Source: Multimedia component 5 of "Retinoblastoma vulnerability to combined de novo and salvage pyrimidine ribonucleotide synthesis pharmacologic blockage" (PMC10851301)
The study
The authors treat cultured human retinoblastoma cell lines with drugs that block the making of pyrimidine ribonucleotides. Brequinar (BQ) inhibits DHODH, an enzyme of the de novo pathway; dipyridamole (DP) blocks uptake of nucleosides such as uridine, which feeds the salvage pathway. They test the drugs alone and together.

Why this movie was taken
It is part of the live imaging of treated and control cultures. It shows Weri-Rb1 cells, a non-adherent line grown in suspension, given 1 µM BQ plus 1 µM DP; a separate movie shows the DMSO (vehicle) control. Single panel, phase contrast in grey, no fluorescence shown, IncuCyte S3, 20x objective. Images were taken every 4 h for 6 days, imaging starting about 40 min after the compounds were added; the printed clock runs from 0d 0h 0m to 6d 0h 0m. Scale bar 200 µm; field 0.88 x 0.65 mm. The black strip at the right and the clideo.com mark are not part of the image.

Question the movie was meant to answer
Do the number, shape and grouping of Weri-Rb1 cells change over six days with both drugs present, and if so, when and how?

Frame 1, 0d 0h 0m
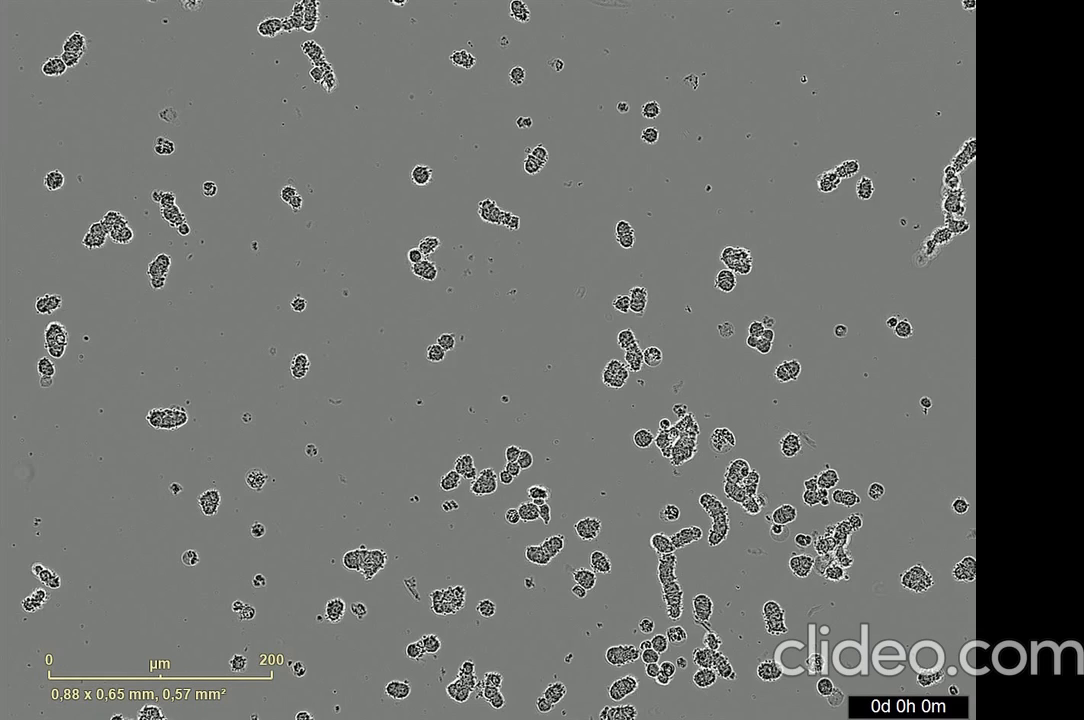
Weri-Rb1 cells are retinoblastoma cells that lack functional RB1, so a main brake on entry into S phase is missing. They grow in suspension, holding on to each other rather than to the plastic, and daughters that stay attached after division can build chains and clumps. Each division demands pyrimidines: UTP and CTP for RNA, UDP-sugars for glycosylation, CTP for phospholipids, and dCTP and dTTP for DNA. Cells make these de novo, where mitochondrial DHODH oxidises dihydroorotate to orotate, or salvage uridine taken up through nucleoside transporters. Brequinar closes the first route and dipyridamole restricts the second, so the experiment asks whether the cells can keep growing and surviving on what remains.

About 40 minutes after drug addition, this is effectively a baseline, because existing nucleotide pools have probably not yet run low enough to change cell form. The population is sparse: single round cells, roughly 10 to 15 µm across, lie among pairs, short chains and small clumps. Most cells have crisp, refractile borders, as intact cells do, and their knobbly surface probably belongs to their normal appearance. A few pale ghosts and scattered fragments indicate some cells were already dead, too early to blame on pyrimidine depletion. Phase contrast alone cannot show cell-cycle stage or viability directly.

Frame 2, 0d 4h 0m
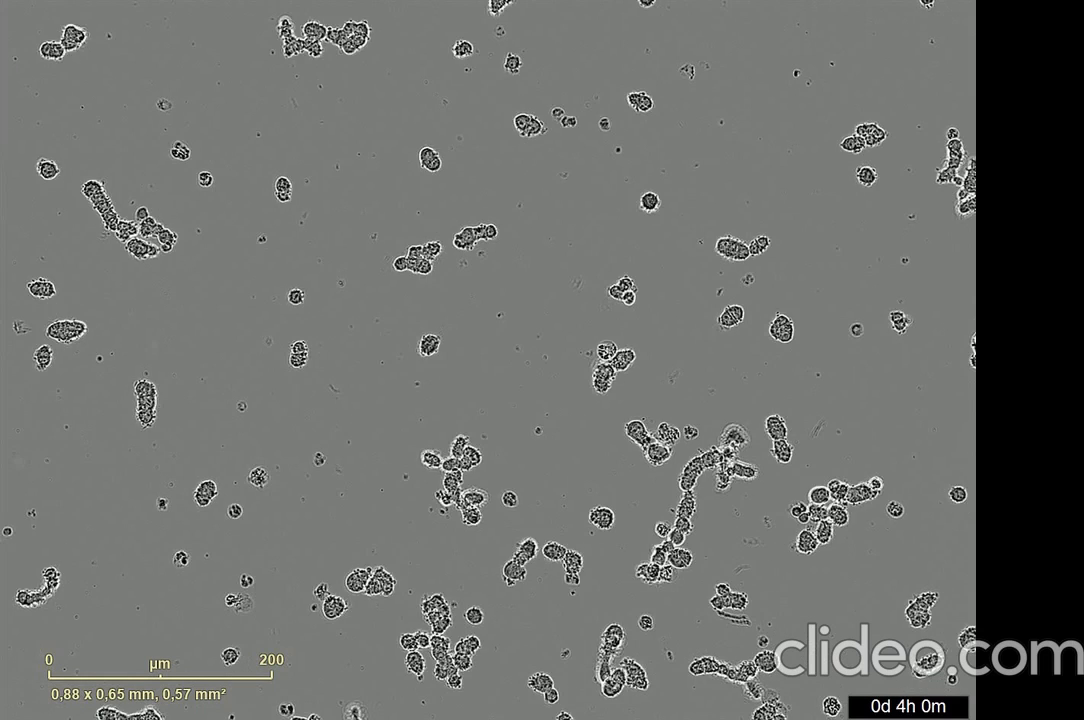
The cells are regrouping rather than visibly multiplying or dying. Neighbouring clumps have met and stuck: two groups on the left now form one branched chain, and in the crowded lower half several short chains and single cells have joined into a longer, bent string. Unanchored cells probably drift or are carried together by medium movement, then hold on through surface adhesion molecules; N-cadherin is a likely candidate from other retinoblastoma work, but nothing here identifies it. With four hours between images, I cannot follow every cell or exclude a few divisions, but fewer separate groups need not mean fewer cells.

Most cells keep their size, refractile border and knobbly surface, so the drugs have no clear effect on form yet. That fits existing nucleotide and RNA pools still buffering the block. One pale, swollen cell with a broad halo at the end of the long string is probably dying, but similar ghosts were present at baseline.

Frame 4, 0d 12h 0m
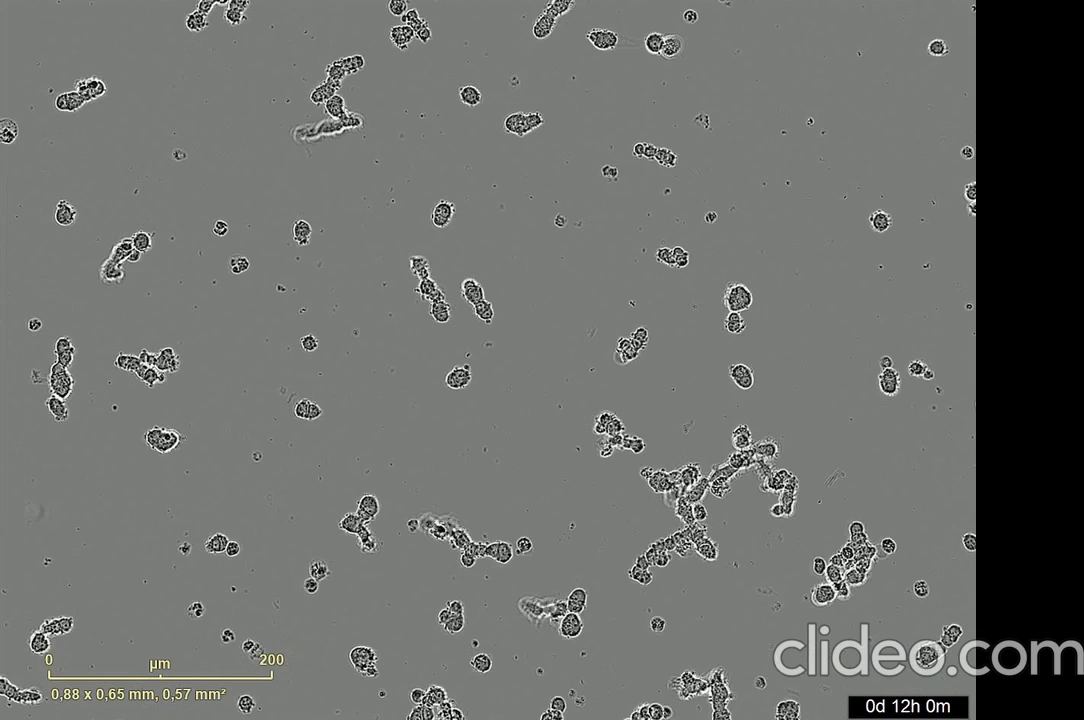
The cells keep making, bending and breaking contacts, so their aggregates are dynamic assemblies rather than fixed products of division. The long string takes in the small clump beside it and becomes a branched network, while the cluster to its right folds its loose arms into a tighter mass. The opposite happens on the left, where the branched chain that formed by 4 h has separated into two groups by 8 h. Adhesion therefore seems strong enough to hold chains together but weak enough to yield, probably to medium movement or tugging between loosely held cells.

Cell number shows no obvious rise or loss, and most cells stay round, refractile and knobbly. Weri-Rb1 is known to double over days, so twelve hours without clear growth is not yet evidence of drug arrest. Several chain segments now look pale and ghostly, probably because they lift out of focus; the haloed cell I called dying at 4 h may have been the same.

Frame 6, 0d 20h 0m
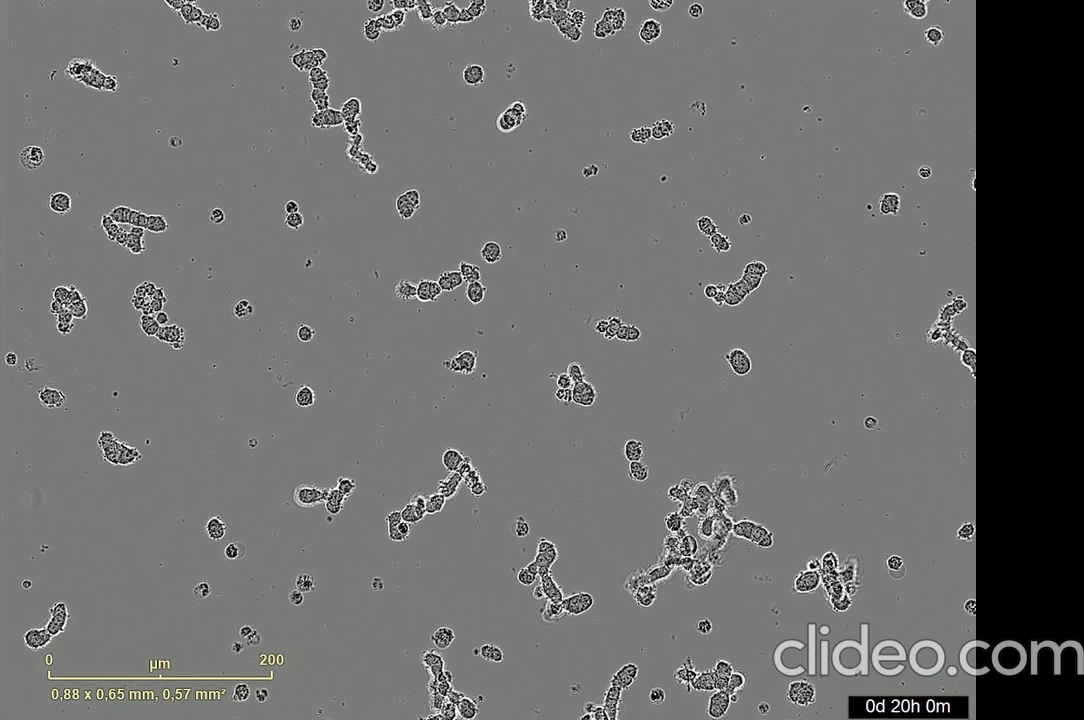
The aggregates are tightening and joining, while nearly all the cells still look intact. The large branched network folds up over these eight hours: by 16 h its arms have swung around open gaps, and by 20 h they form a compact clump with cells stacked at different heights. Near the centre, two neighbouring short chains join end to end by 16 h and remain linked at 20 h. Folding brings more cell surfaces together, so further adhesions can probably hold the new shape.

The pale arm of the zigzag chain is crisp and knobbly again by 20 h, which supports lifting out of focus rather than death.

Cell number shows no convincing rise, and there is no wave of swelling or fragmentation. In neuroblastoma cells, 1 µM brequinar lowers UTP and CTP [PMC9798925], and pyrimidine shortage holds leukaemia cells in S phase [PMC6802504], so these cells could already be short of nucleotides. Phase contrast cannot show that, and slow normal growth would look similar.

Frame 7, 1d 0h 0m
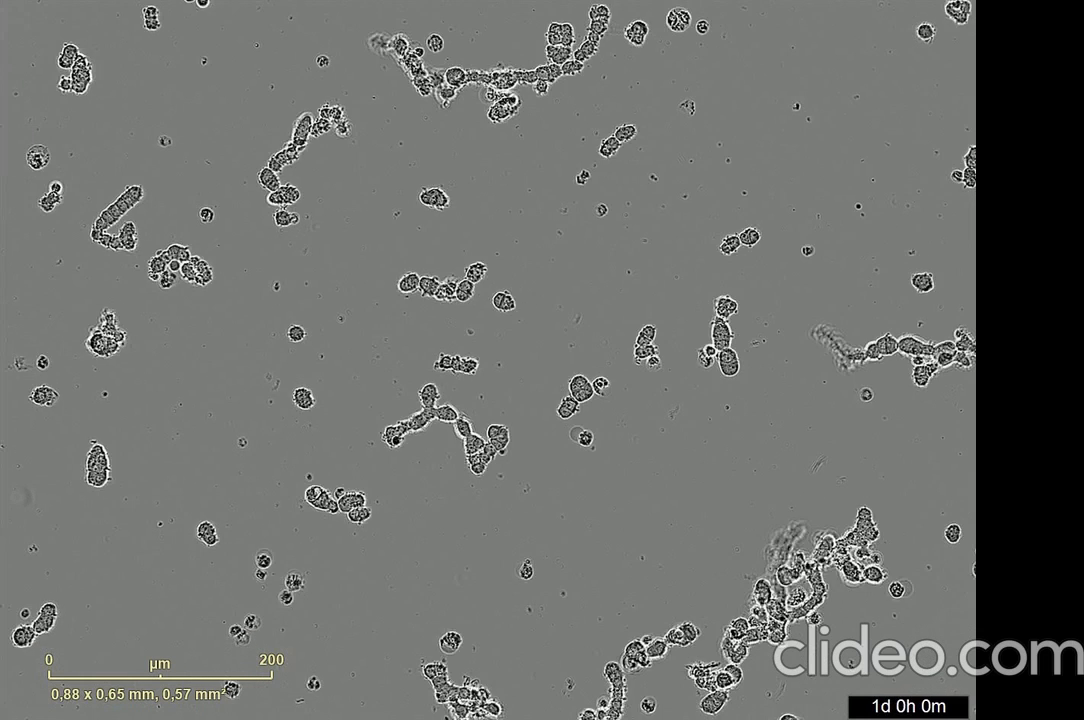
The aggregates keep growing by joining, but the compaction I described at 20 h was not lasting. The large folded clump has opened into a looped, branched network and apparently joined the cluster to its right, while groups along the upper edge now form one long arched chain, though some cells may have entered from outside the field. Cells seem to keep their holds while the chains between them pivot, probably as medium movement shifts them. Blurred arms are most simply cells lifted out of focus.

Most cells remain refractile and knobbly, with no clear gain or loss in number. A few small single cells carry a clear, rounded blister, which probably marks membrane damage and death; one already had it at 20 h, so this is not a new wave. Some smooth ovals look large, perhaps cells growing without dividing, as S-phase delay would allow, but internal lines suggest that several are tightly joined pairs.

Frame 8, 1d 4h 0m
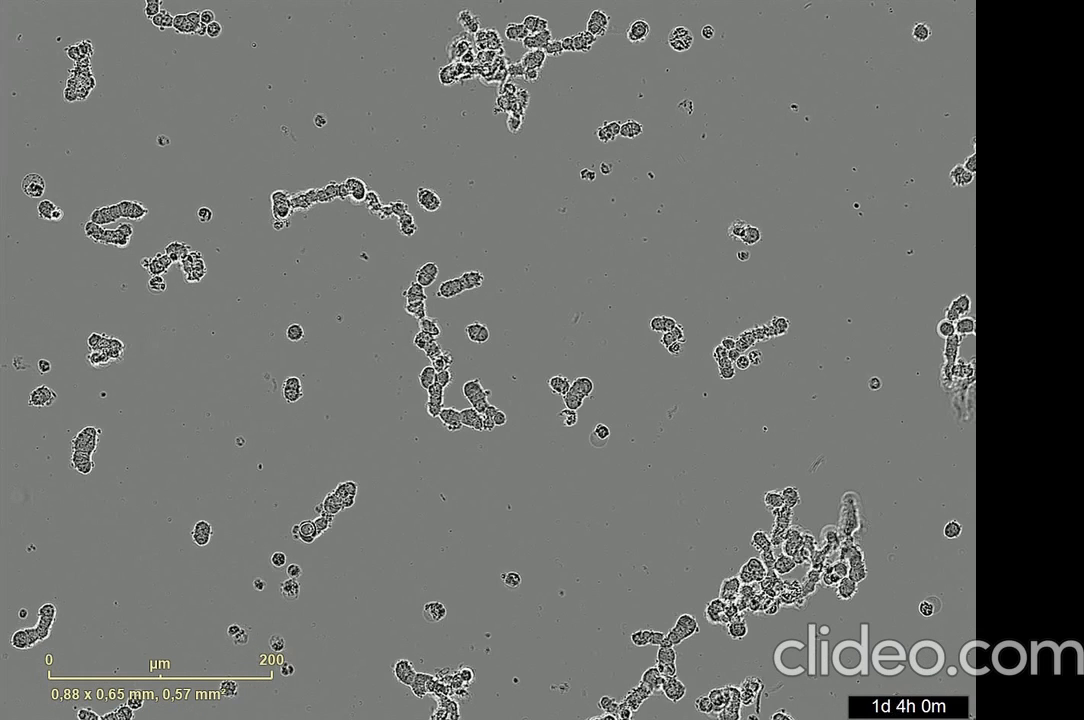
The cells are still building longer chains by contact and folding, with no clear sign that growth or death has changed pace. Near the centre, the short chain, the zigzag chain and probably the small row between them now form one bent string. The long arch along the upper edge has folded its free end into a branched clump, and the large lower network has gathered some arms while keeping a gap. Cells therefore seem to hold their neighbours while the assemblies pivot, probably in moving medium.

The group with smooth ovals now shows as a bent row of several knobbly cells. That fits tightly joined or overlapping cells turning into view better than single cells enlarged by S-phase delay, although division could add some.

Two blistered cells keep their clear blisters, apparently without bursting, and no wave of damage joins them. Pyrimidine shortage may already be slowing the cycle, but it has not visibly cost the population its integrity.

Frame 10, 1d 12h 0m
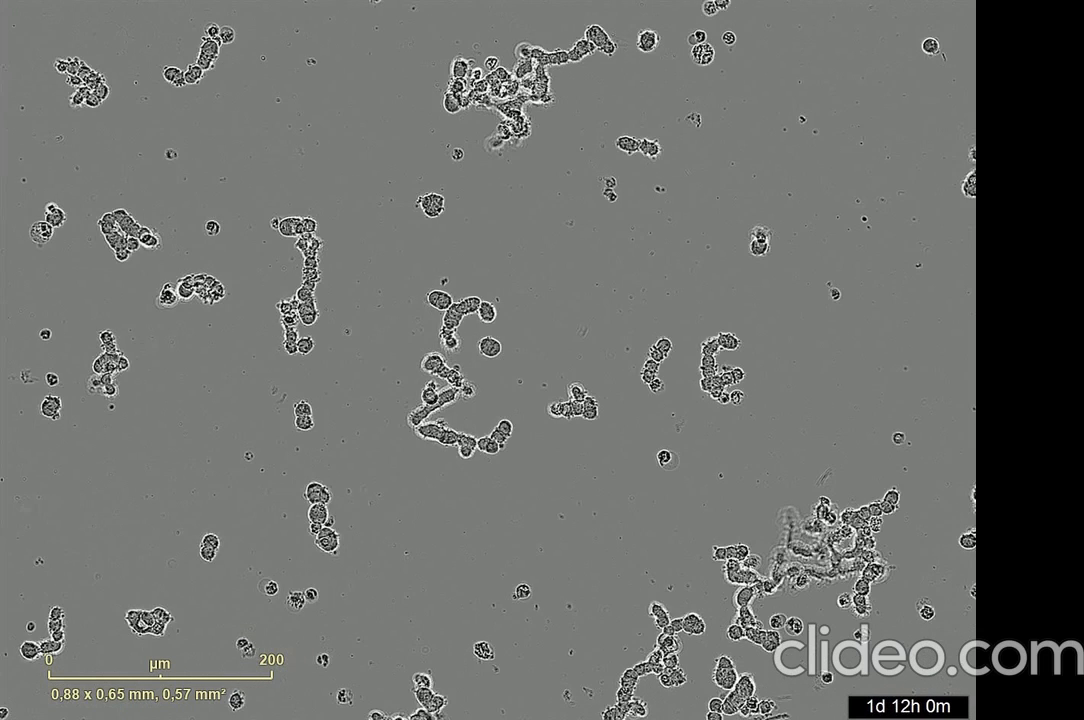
The cells now show that their chains can exchange partners as well as grow. The long central string breaks by 1d 8h: its upper cells join the neighbouring short row, while the lower cells stay together and later fold into a zigzag. The arched chain to its left swings upright and by 1d 8h apparently picks up a lone round cell beside its free end. Adhesion thus still works under both drugs, but some junctions yield, probably to moving medium.

A few isolated ovals now look like clear two-cell pairs, and one near the centre has become a broader, lobed group. Some divisions may therefore still be finishing, although a pair turning into view would look the same. There is no clear jump in number, and cells leaving at the right edge confuse the count.

Most cells remain refractile and knobbly. One blistered cell persists, without a wave of death around it, and the blurred arms of the large lower network probably lie out of focus. Any pyrimidine shortage may be slowing growth without yet breaking down cells.

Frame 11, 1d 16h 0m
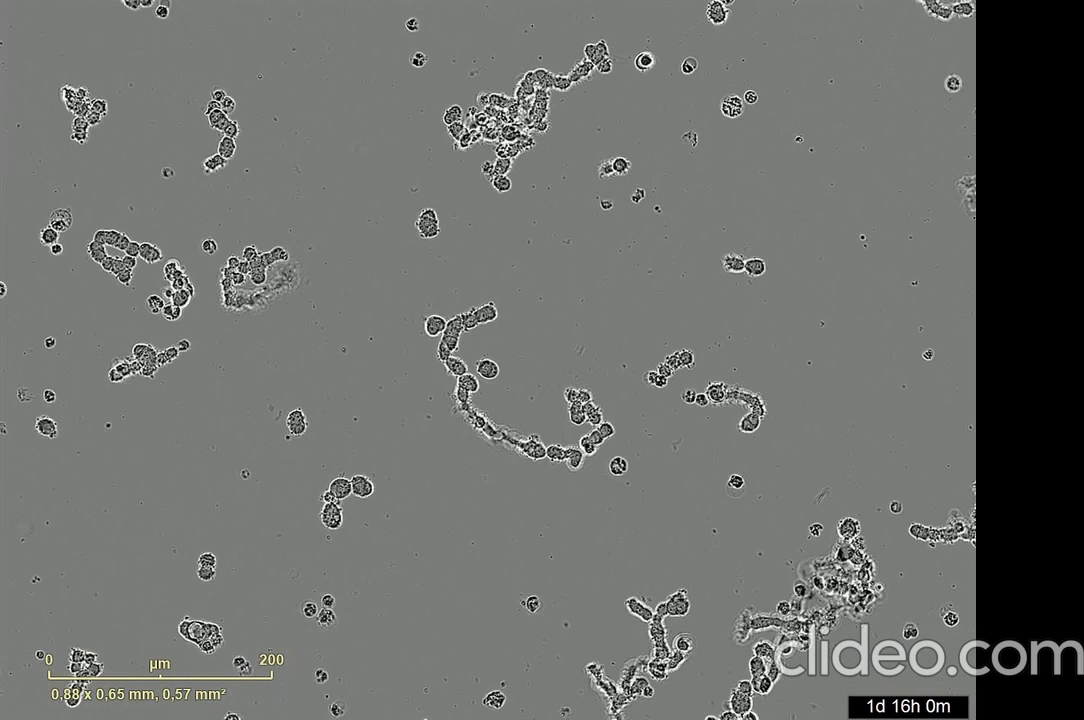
The cells that parted at 1d 8h are linked again, so losing a junction does not stop them re-adhering. The short row has rejoined the zigzag below it, the zigzag has opened into a long arc, and its far end apparently picks up the small clump that lay beyond. Some links along this arc are thin and blurred. The cells there may be pulled taut, but tilting out of focus could look the same. The lone round cell beside the arc stays separate, so coming close does not guarantee attachment.

Elsewhere, the upright chain folds into a looped clump with one arm out of focus, while a tight clump to its left opens around a gap.

Cell number still shows no convincing rise, though cells crossing the edges limit the count. A few small single cells have dark, coarse interiors, perhaps early death, but the blistered cell persists and most chained cells stay refractile. Pyrimidine shortage, if present, is still not visibly dismantling cells or abolishing adhesion.

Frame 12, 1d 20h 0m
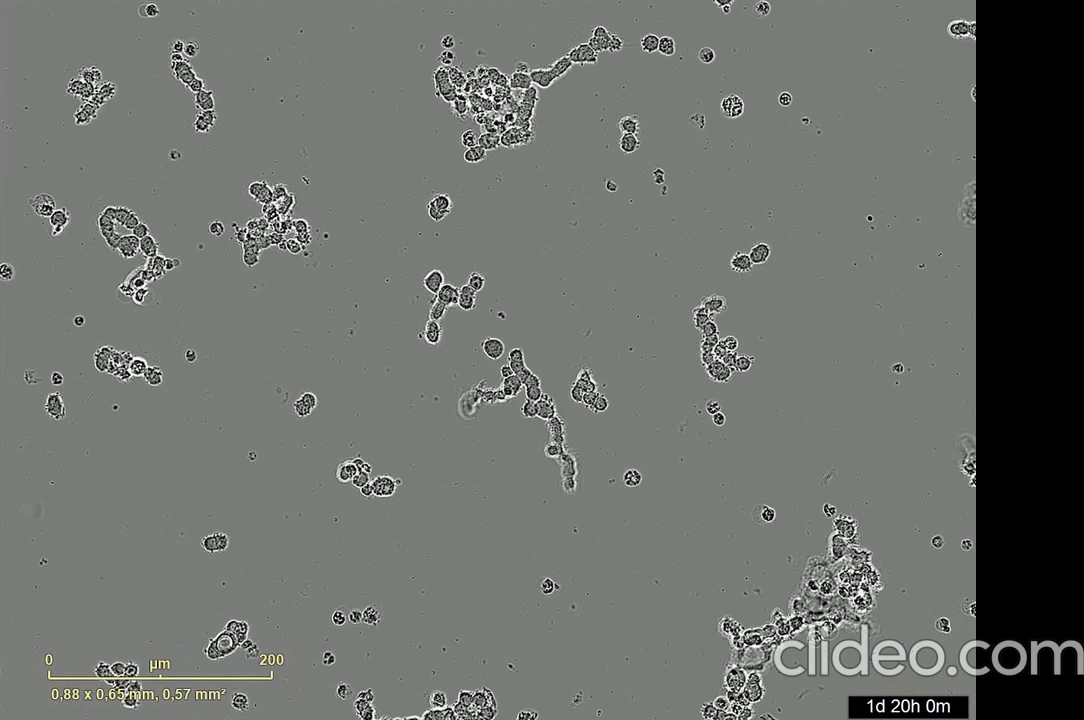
The cells reverse some of the last regrouping. The long arc breaks, apparently where its links looked thin and blurred: its upper cells now form a small branched group, the middle ones remain as another branched chain, and the clump at its far end has come away. Those links were therefore probably weak points under strain, not just out of focus. The lone round cell beside the arc still does not attach.

Adhesion continues elsewhere. The two short chains to the right merge, apparently shedding two small cells, and the ring-shaped chain on the left joins its neighbour. Blurred arms of the looped clump and part of the large lower network return as crisp cells, so they were not dying.

Near the top, a cell that stood alone and round in the preceding images, with a bright smooth rim at 1d 16h, is replaced by two adjoining cells of equal size. This is the best candidate so far for a completed division, so some cells probably still finish a cycle under both drugs, although a pair tipping over could look the same. One blistered cell persists. One likely division is no population rise, and there is no wave of death, so slowed cycling remains possible but unproven.

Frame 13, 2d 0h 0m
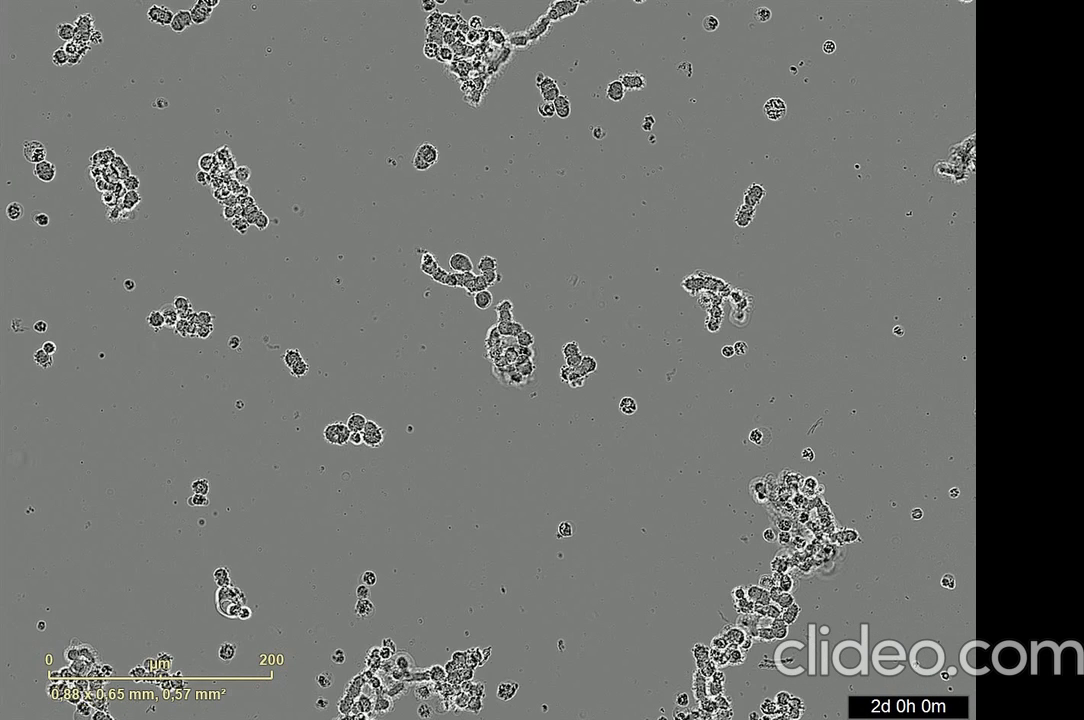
The cells are folding open chains back into compact clumps, so adhesion still works at two days. The long branched chain near the centre curls into a clump around a small gap, and the ring-shaped chain on the left closes into an elongated mass. Just above the central clump, the branched group swings toward the lone round cell, which now touches it; whether they have bonded is not yet clear. The large lower network does the reverse and stretches into lobes, with more of its cells back in focus.

The persistent blistered cell now carries its blister on the opposite side, most simply because it has rolled over, so the blister is probably a stable attached sac from old damage. Isolated cells with coarse, dark interiors also remain whole, which makes rapid death less likely.

Clusters entering at the lower edge and leaving at the top account for much of the apparent change in number. Growth could be restrained by pyrimidine shortage, but there is still no clear collapse.

